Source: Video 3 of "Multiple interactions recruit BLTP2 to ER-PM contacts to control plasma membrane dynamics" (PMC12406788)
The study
The authors ask where BLTP2, a bridge-like lipid transfer protein anchored in the endoplasmic reticulum (ER), is located in human and other mammalian cell lines, and which lipids and proteins determine its location, including at contacts between the ER and the plasma membrane (PM).

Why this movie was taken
It tests the role of the PM lipid PI(4,5)P2. A live COS-7 cell co-expresses BLTP2^Halo (white, labelled with a fluorescent Halo ligand), FAM102A-GFP (a C2-domain protein studied as a possible PM partner; not shown) and an untagged muscarinic receptor M1R (not shown). Oxo-M (10 µM) activates M1R and, through phospholipase C, depletes PI(4,5)P2; the antagonist atropine (50 µM) is added about 8 min after Oxo-M to reverse the stimulation. Single panel, spinning-disk confocal, 37°C; focal plane not stated for this movie. Frames 7 s apart; printed clock 00:00 to 13:44 (read as min:s), with drug labels printed under it. Scale bar 5 µm.

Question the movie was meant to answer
Does the distribution of BLTP2 in the cell change after Oxo-M and after atropine, and if so how, where and how soon?

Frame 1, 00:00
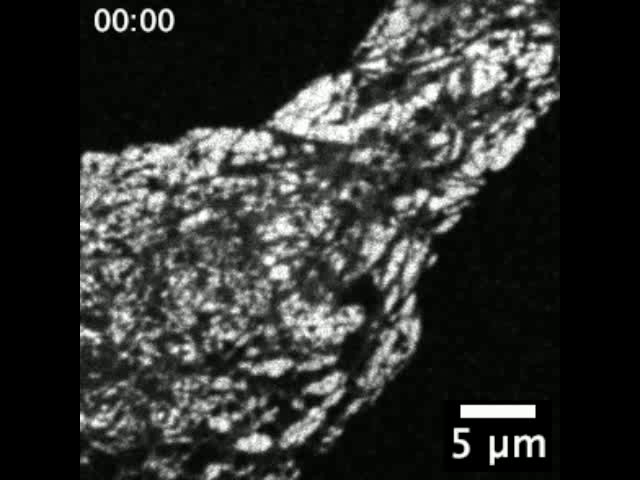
BLTP2 in this resting COS-7 cell is concentrated in many discrete patches, as expected if much of it sits where cortical ER is pressed against the plasma membrane. BLTP2 is anchored in the ER by its N-terminal end. Its long rod carries a hydrophobic groove along which lipids are thought to slide, so it can bridge two membranes only if its far end grips the partner bilayer. PI(4,5)P2, the signature acidic lipid of the inner plasma membrane leaflet, could provide that grip directly or through a partner such as the co-expressed FAM102A.

No drug label is printed yet, so this is the baseline. BLTP2 forms broad plaques and elongated, often parallel patches, one to several micrometres long, densest in the narrow arm of the cell and along its margins. A finer, grainy mesh occupies the wider body, and dim gaps separate the patches. Such flat, face-on patches suggest a focal plane near the basal membrane, but without an ER or plasma membrane marker I cannot prove they are contacts. Overexpressed FAM102A may also enlarge them.

Oxo-M will drive phospholipase C to cleave PI(4,5)P2. If BLTP2 needs that lipid, it should leave the patches and spread through the ER, then return after atropine as the lipid is resynthesised.

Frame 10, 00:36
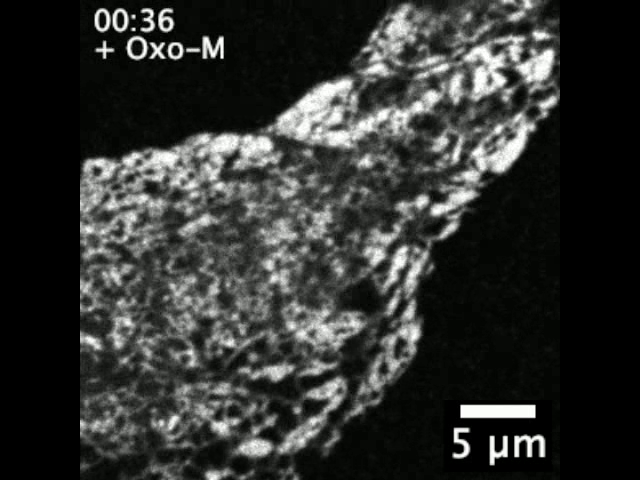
BLTP2 begins to leave its smaller patches within about 7 s of the first Oxo-M label. The patches hardly changed through the baseline, and at 00:29, when the label appears, they were still largely intact. By 00:36 many in the cell body have dimmed and lost their sharp edges, and BLTP2 there now outlines a finer mesh with rounded dark openings, as expected if it is spreading through the ER network. The large plaques in the arm and along the margins mostly persist, though some are thinner or more perforated.

In other cells overexpressing M1R, phospholipase C depletes PI(4,5)P2 within seconds to tens of seconds, so this timing fits BLTP2 losing its hold on the plasma membrane while staying anchored in the ER. The larger plaques probably release later because they hold more BLTP2 or retain the lipid longer. The cell edge also shifts slightly, so a small focus change on drug addition could contribute; continued loss would argue against that.

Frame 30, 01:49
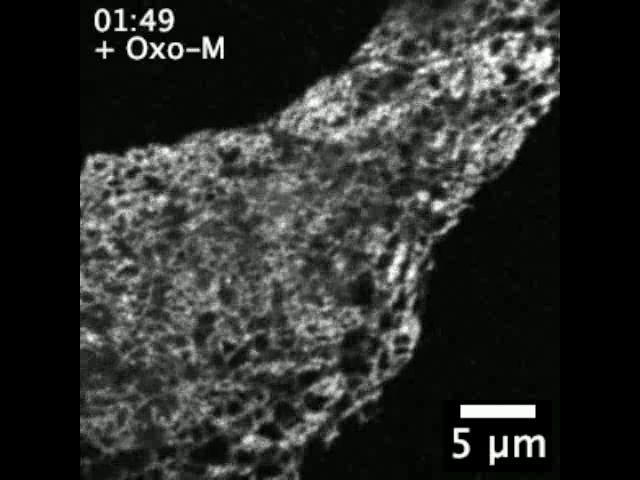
BLTP2 keeps leaving its plasma membrane-like patches and spreading through the ER, and the large plaques that held out at 00:36 are now giving way too. The loss is gradual: remaining patches in the cell body and along its upper margin soften first, while the big plaques in the arm thin and perforate over the following minute. By 01:49, about 80 s after the Oxo-M label, most have become lacy. BLTP2 now outlines a fairly continuous network of tubules and rounded openings, and some formerly dim gaps have filled in, which favours redistribution over bleaching.

Release is incomplete: a few short bars and spots near the concave margin, and patches far along the arm, remain in place. They and the mesh stay sharp, so a focus shift is now a weaker explanation.

PI(4,5)P2 usually falls faster than this, so the slow tail probably reflects multivalent binding, rebinding within dense plaques, or slow release of a partner such as FAM102A, which is not shown.

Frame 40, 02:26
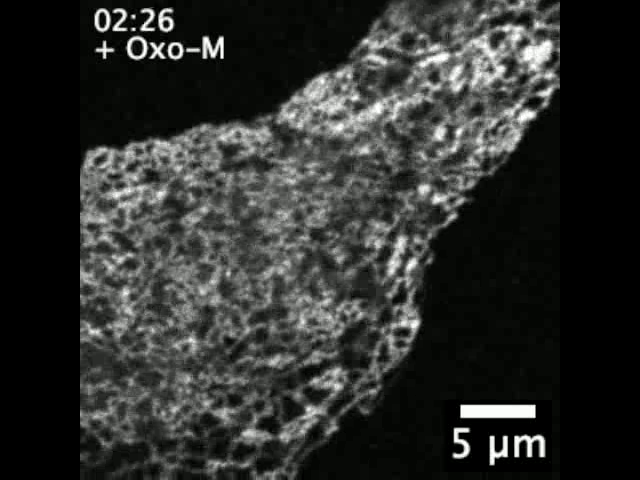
The fast phase of BLTP2 release is over. From 01:49 to 02:26 the protein stays spread through an ER-like network and its overall distribution changes only a little. The bars near the concave margin become somewhat shorter and more broken, and BLTP2 fills in more of the mesh where the arm joins the body. Meanwhile tubules and openings shift position from frame to frame, as expected for a living ER network that BLTP2 now simply rides along with.

The compact spots at the base of the arm and the bright area far along it barely change. They could be contacts held by remaining PI(4,5)P2 or by another interaction, but they could equally be dense ER seen from above; without an ER marker I cannot separate these. With Oxo-M still present, there is no sign of patches re-forming, consistent with sustained receptor signalling keeping PI(4,5)P2 low.

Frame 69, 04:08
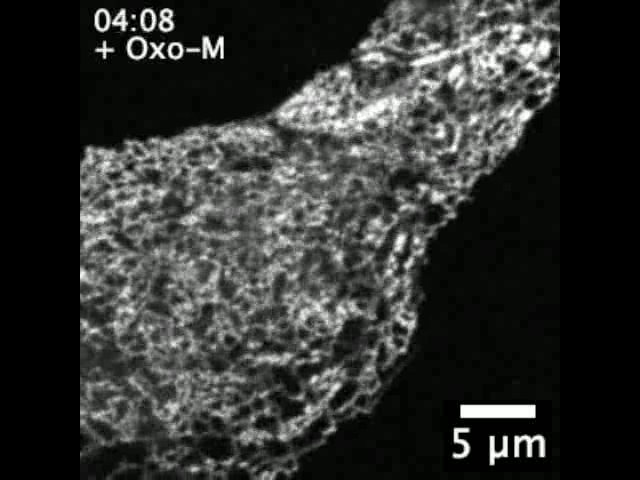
BLTP2 stays spread through the ER-like network for this whole interval, more than three and a half minutes after the Oxo-M label, so the released state is sustained while receptor signalling continues. The broad baseline plaques do not return: patch contrast stays at its floor in both body and arm, and the overall signal has not faded. The mesh reads as a network of tubules and rounded openings that rearranges from frame to frame, especially along the convex margin of the body, consistent with BLTP2 remaining anchored in a mobile ER.

The arm is a local exception. One bar there, 2 to 3 µm long until then, extends from about 03:46 into a line of 5 to 6 µm, and by 04:08 a band at the arm's base looks more compact. These could be ER tubules or folds aligning, perhaps along microtubules, or local re-attachment if some PI(4,5)P2 recovers as the receptor desensitises. Without ER, plasma membrane or lipid markers I cannot choose, and such limited changes do not amount to recovery; atropine is the real test.

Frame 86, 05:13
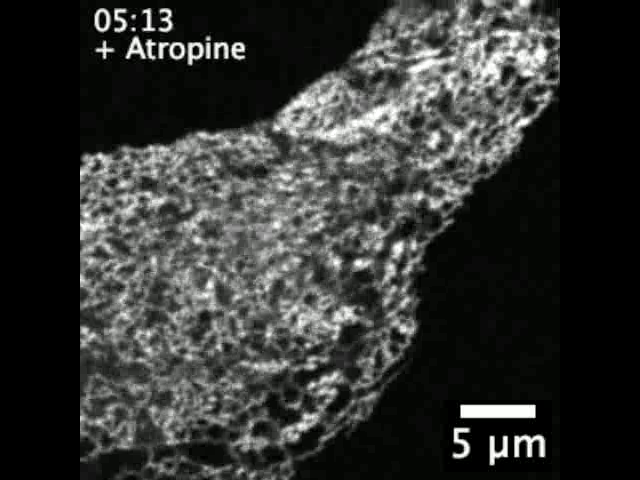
BLTP2 has not broadly returned to the plasma membrane-like patches yet: about a minute after the atropine label first shows at 04:15, it still follows a fine ER-like network across the body and arm. Atropine blocks the receptor, but phospholipase C must first shut down and kinases must rebuild PI(4,5)P2 from PI and PI4P. In other cells this takes from tens of seconds to minutes, so a lag is expected even if BLTP2 binding is reversible.

The changes are local. The line in the arm shortens toward the original bar, which stays bright, and a second, parallel bar stands out beside it by 05:06. In the body just inside the concave margin, a short bright bar appears from about 04:51. These could be the first sites of recapture, since small contacts may re-form before the lipid recovers widely, but ER tubules or folds coming together could look the same. The whole cell also jumps by about 0.4 µm at 05:13, so fine differences in that frame may reflect focus.

By the printed clock, atropine arrives just under 4 min after Oxo-M, not the stated 8, so I time recovery from the label.

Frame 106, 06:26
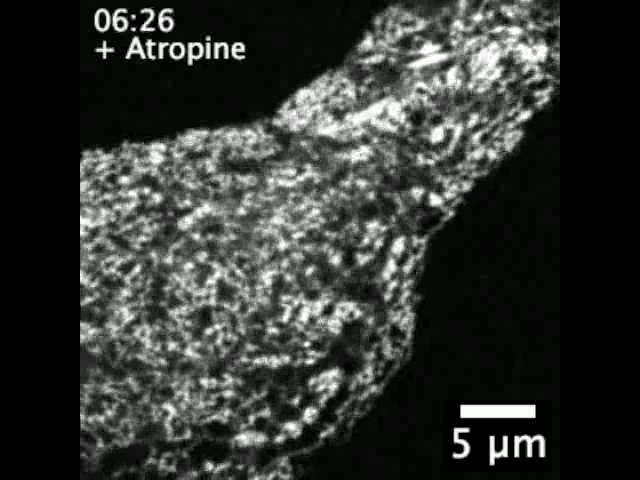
BLTP2 is starting to gather again into plasma membrane-like patches, so its release appears at least partly reversible. The turn is gradual: the mesh changes little at 05:21, but from about 05:28 to 05:50, some 75 to 95 s after the atropine label, the band at the arm's base thickens, short bars brighten within the arm, and small patches begin to stand out in the body. By 06:26 compact spots and bars also mark the concave margin, the convex margin and the body, which has regained about half of the patch contrast it lost to Oxo-M, while the mesh between many patches dims. Overall brightness stays level through this turn, so BLTP2 is being recaptured from the ER network and the cell is not simply brightening.

The lag fits PI(4,5)P2 resynthesis after receptor block, probably followed by re-engagement of BLTP2 or a partner. The patches remain smaller and more fragmented than the baseline plaques, most clearly in the arm, where the bars thicken but the broad sheets have not re-formed.

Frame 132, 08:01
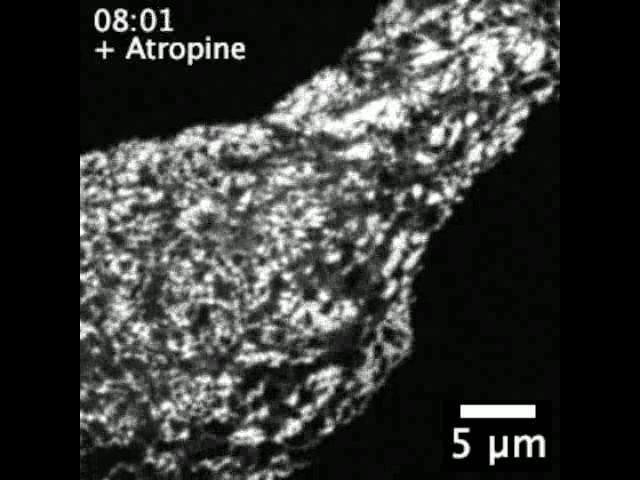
BLTP2 is now being recaptured across the whole cell, both by enlarging patches seeded at 06:26 and by forming many small ones in the body. The band at the arm's base fills in gradually, becoming more solid by about 07:25. Bars in the arm and just inside the concave margin thicken while staying nearly in place. Such stationary patches within a shifting network suggest ER held against a fixed partner, presumably the plasma membrane. In the body, the fine mesh breaks up into closely spaced bright patches, mostly well under a micrometre wide, with dim gaps between them.

Recovery is slower than release and uneven in form. About 3 min 45 s after the atropine label, the body has regained roughly two-thirds of the patch contrast it lost, whereas the arm, which began with the broadest plaques, has regained only about half of its large-scale pattern or less, as separate bars. Tubules and openings persist along the convex margin. Continued PI(4,5)P2 resynthesis probably drives the gain; small contacts may simply need less time to rebuild than micrometre-wide ones, where more ER must be drawn against the membrane.

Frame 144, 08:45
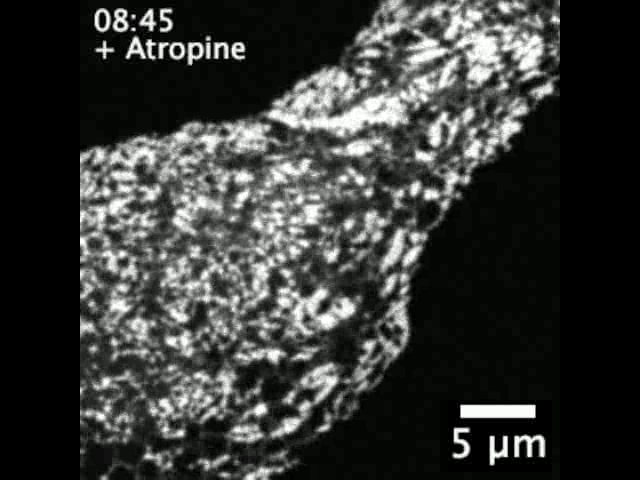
BLTP2 is still being recaptured over these 44 s, by consolidation of existing patches in the arm and by continued gain in the body. At the arm's base, the band fills in along the edge facing the body and becomes a nearly continuous strip. Two neighbouring bars inside the concave margin thicken, and a lacy cluster in the body, near the convex bulge, gathers into a few compact blobs. These patches stay nearly in place from frame to frame. Small patches across the upper and lower body also sharpen as the gaps around them dim, bringing the body to roughly four-fifths of the patch contrast it lost to Oxo-M.

About 4 min 30 s after the atropine label, tubules and openings persist along the convex margin, and the broad plaques of the arm are still replaced by narrower bars. Consolidation would fit BLTP2 moving through the ER membrane into contacts that already hold it, or small contacts widening as more ER is pulled against the plasma membrane; BLTP2 signal alone cannot separate these. PI(4,5)P2 may be nearing its resting level so that contact growth limits what remains, but the lipid is not measured here.

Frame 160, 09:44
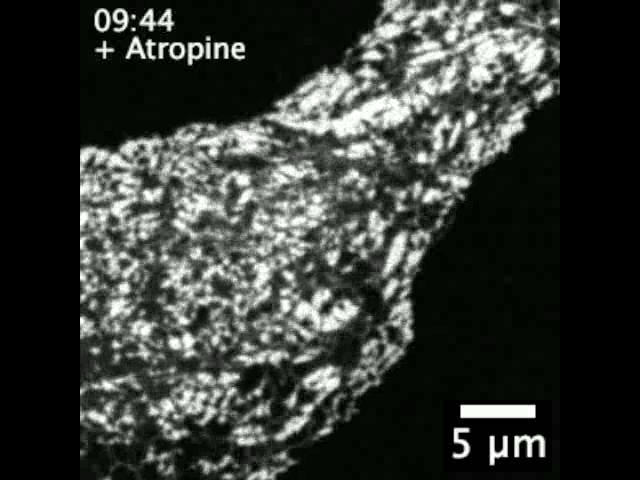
BLTP2 recapture is now a slow maturation, with existing patches changing shape more than new ones appearing. In the lobe at the arm's base, the grainy signal resolves from about 09:14 into parallel streaks, while the neighbouring strip stays bright. The larger bar inside the concave margin becomes more solid in place, and short streaks sharpen along the upper margin of the body. This elongated, parallel arrangement recalls the baseline, so the cell probably reuses a cortical layout, perhaps ER fitted between stress fibres or along microtubules, neither of which is labelled.

About 5 min 30 s after the atropine label, the body carries closely packed small patches and its patch contrast is levelling off near the resting value. Recovery remains incomplete in another sense: the broad plaques of the arm and margins have not re-formed, and the convex margin is still edged by open tubules. At the concave margin, a tubule-bounded opening lasts through 09:29 and is crossed by tubules by 09:44, when a faint strand shows just outside it. Local ER or edge remodelling, with a sample shift of about 0.2 µm at 09:44, explains this better than BLTP2 recapture.

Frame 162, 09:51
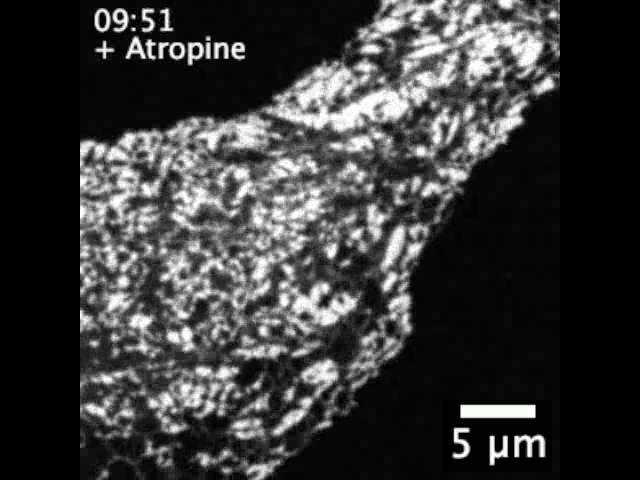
BLTP2 holds its partly recovered distribution over these 7 s, about 5.5 min after the atropine label, with no clear further recapture. The whole cell pattern shifts together by roughly half a micrometre toward the upper margin, most simply a stage or sample shift and not cell migration or BLTP2 transport. Allowing for that, the strip at the arm's base, the parallel streaks in the neighbouring lobe, the bars inside the concave margin and the blobs near the convex bulge keep their shapes and spacing.

Only fine details differ: small gaps within the strip and links in the body's mesh change slightly, no more than the frame-to-frame rearrangement seen before. The patches therefore outlast the ER network's rapid remodelling, consistent with stable tethering while any remaining PI(4,5)P2-driven recovery proceeds too slowly to register in one interval. Fine tubules and openings still line the convex margin, so recovery remains incomplete there.

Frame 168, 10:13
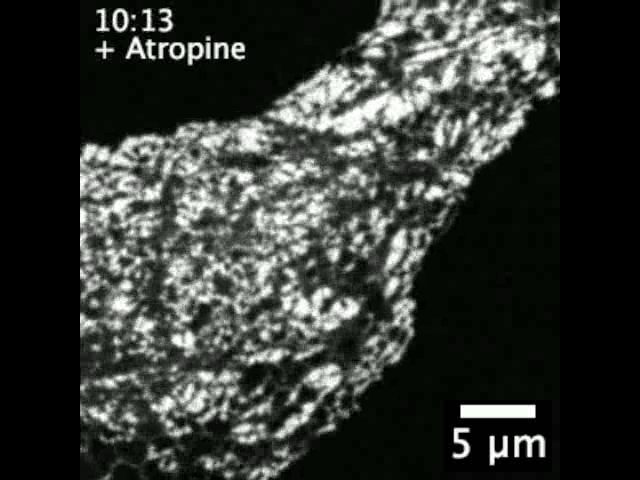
BLTP2 stays in its partly recovered distribution, with only slow remodelling of existing patches nearly 6 min after the atropine label. The whole cell jitters back and forth by 0.2 to 0.4 µm from one frame to the next, ending with a move back of roughly 0.35 µm at 10:13. Such reversals support a stage or sample shift and not cell movement.

Allowing for that, the lobe at the arm's base fills in a little and its streaks crowd closer to the bright strip, whose inner slit is less distinct. Not every patch gains: the large bar inside the concave margin looks slightly narrower and more broken, and the blobs near the convex bulge now resolve into small loops around dark centres. BLTP2 is therefore probably near a balance between capture and loss, held in patches whose underlying ER still reshapes, though a small focus change could alter such detail. Fine mesh persists along the convex margin, so PI(4,5)P2 recovery alone may not quickly rebuild the baseline plaques.

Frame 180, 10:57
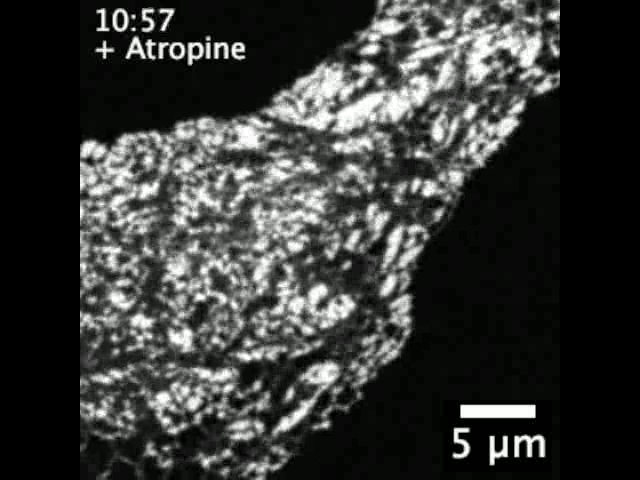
BLTP2 is still being captured locally, about 6 min 40 s after the atropine label, mainly in the part of the body beside the concave margin. Short oblique bars there separate gradually from the mesh. The large bar that looked narrower and broken at 10:13 resolves by about 10:35 to 10:42 into sharper parallel bars that persist, and the gaps around them dim. A compact patch on the body's upper margin also brightens from about 10:42. My suggestion of a near balance therefore holds for the cell overall, but not for this region, where capture still seems to exceed loss.

The strip at the arm's base stays bright, but its end nearest the body becomes partly separated, so established patches still remodel. The new bars share an orientation, which probably reflects cortical ER fitted between aligned cytoskeletal fibres as PI(4,5)P2-dependent tethering is restored. ER realignment alone could look similar. The rest of the body keeps its dense array of small patches with little net change, while tubules and openings persist along the convex margin.

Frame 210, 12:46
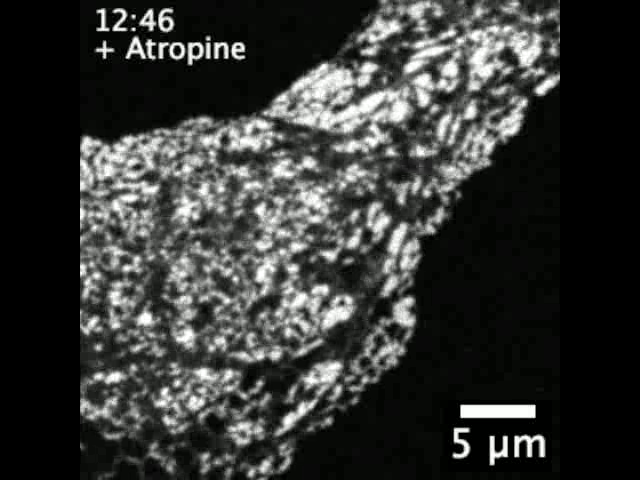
BLTP2 stays partly recaptured, but about 8 min 30 s after the atropine label it is redistributing among patches more than gaining overall. In the lobe at the arm's base the streaks fill in and crowd together, and farther along the arm BLTP2 resolves into short bars and rounded patches separated by dim gaps. A compact spot where the concave margin meets the convex bulge stands out from about 11:03 and persists. Meanwhile the neighbouring strip loses a little of its brightest signal from about 11:25 and resolves into strands, and the blobs near the bulge break up partly.

The body keeps its small patches, with no clear change in their contrast, although individual ones come and go: the upper-margin patch I counted as capture at 10:57 disperses into several small spots, so it was transient. PI(4,5)P2 has probably largely recovered, leaving local contact turnover and ER remodelling to set where BLTP2 collects; the lipid is unmeasured. The lasting difference from baseline is one of size: many small contacts are back but the broad plaques are not, so the amount of flat cortical ER or of a partner may limit how far contacts grow.

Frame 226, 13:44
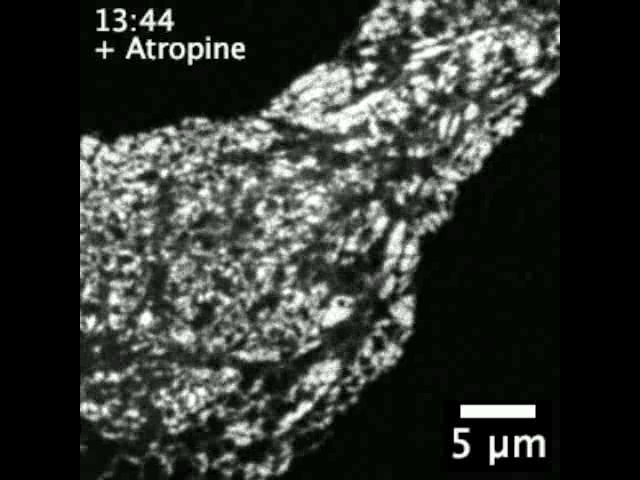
BLTP2 ends the movie partly recaptured, about 9 min 30 s after the atropine label, with patches still exchanging material but no broad new recovery. At the arm's base, the strands of the strip shift and merge again by 13:44 with hardly any change in total signal, so their earlier separation was local turnover and not the start of lasting release. Along the arm's edge near the concave margin, a lacy oval patch already present at 12:46 becomes more sharply bounded by a dim gap. Just inside that margin, two oblique bars become the sides of a loop, while the larger bars beside them persist.

Small patches cover the body, open tubules still edge the convex margin, and the broad baseline plaques have not re-formed. Overall, BLTP2 left its patches within seconds to about 80 s of Oxo-M and began returning 75 to 95 s after atropine, slowly and unevenly. This supports reversible, PI(4,5)P2-dependent tethering, but cannot separate direct lipid binding from a partner such as FAM102A, or exclude other phospholipase C effects such as calcium and diacylglycerol.

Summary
BLTP2 is an ER-anchored lipid-transfer bridge that probably needs PI(4,5)P2, directly or through a partner, to grip the plasma membrane. At rest (00:00 to 00:29) it is concentrated in broad plaques, parallel bars and smaller patches, probably where cortical ER meets the plasma membrane. Oxo-M (label at 00:29) activates M1R and phospholipase C, which should consume PI(4,5)P2. BLTP2 leaves the small patches of the body within about 30 s and most large plaques of the arm by 01:49. It then follows a mobile, ER-like network through 04:08 without overall fading, although a few spots and bars persist.

Atropine (label at 04:15) blocks the receptor. Apart from isolated bars, BLTP2 hardly responds for about a minute, consistent with time needed to resynthesise the lipid. Patches regather from 05:28 to 05:50, spread by 06:26 and enlarge through 08:45. Gains then give way to local exchange and reshaping until 13:44. The body regains most of its small-patch contrast (about three-quarters or more of what was lost), whereas the arm regains less than half and the broad plaques do not re-form; the convex margin stays edged by open tubules.

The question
Yes: BLTP2 redistributes after both drugs. After Oxo-M it moves from patches into an ER-like network, starting within about 7 s and largely complete by about 80 s (00:00 against 00:36, 01:49 and 04:08). After atropine it regathers from about 75 to 95 s (06:26, 08:01), throughout the cell but as smaller patches than before, and is still only partly recovered in that sense at 13:44.

The movie answers the distribution and timing clearly, but the mechanism only partly. PI(4,5)P2, ER and plasma membrane are not shown, this is one cell, and calcium or diacylglycerol could contribute. In COS-7 and other cells, Oxo-M with M1R also reversibly displaces another ER-anchored tether, GRAMD2a, which binds PI(4)P as well as PI(4,5)P2 (PMC5823543), so PI(4)P loss or recovery may matter here too. The printed labels put atropine just under 4 min after Oxo-M, not 8, so absolute times are uncertain.

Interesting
1. BLTP2 at first regathers partly at former sites: baseline-bright places regain brightness over baseline-dim ones until about 08:45, including the bars beside the concave margin and the cluster near the bulge, after which the layout drifts away from the original (00:00, 08:45, 13:44). A cortical layout may guide contacts but does not fix them. I am fairly confident of the recurrence, less of the cause. Test: repeat stimulation with ER, plasma membrane and cytoskeletal markers, then disrupt actin or microtubules.

2. Small patches recover well, broad plaques poorly (00:00 against 13:44). In the companion cell with FAM102B (Video 4), broad plaques do re-form, so this is not a fixed limit of BLTP2; cell-to-cell differences, the partner expressed, or edge retraction and focus here could explain it. Confidence is moderate. Test: image BLTP2, each FAM102 protein and a PI(4,5)P2 sensor together by TIRF in many cells.

3. Solid plaques give way to tubules and openings. BLTP2 may simply leave, or the cortical ER may itself detach and change shape, perhaps in response to calcium; I cannot choose. Test: add a luminal ER marker, buffer calcium, and deplete PI(4,5)P2 with a recruitable 5-phosphatase.

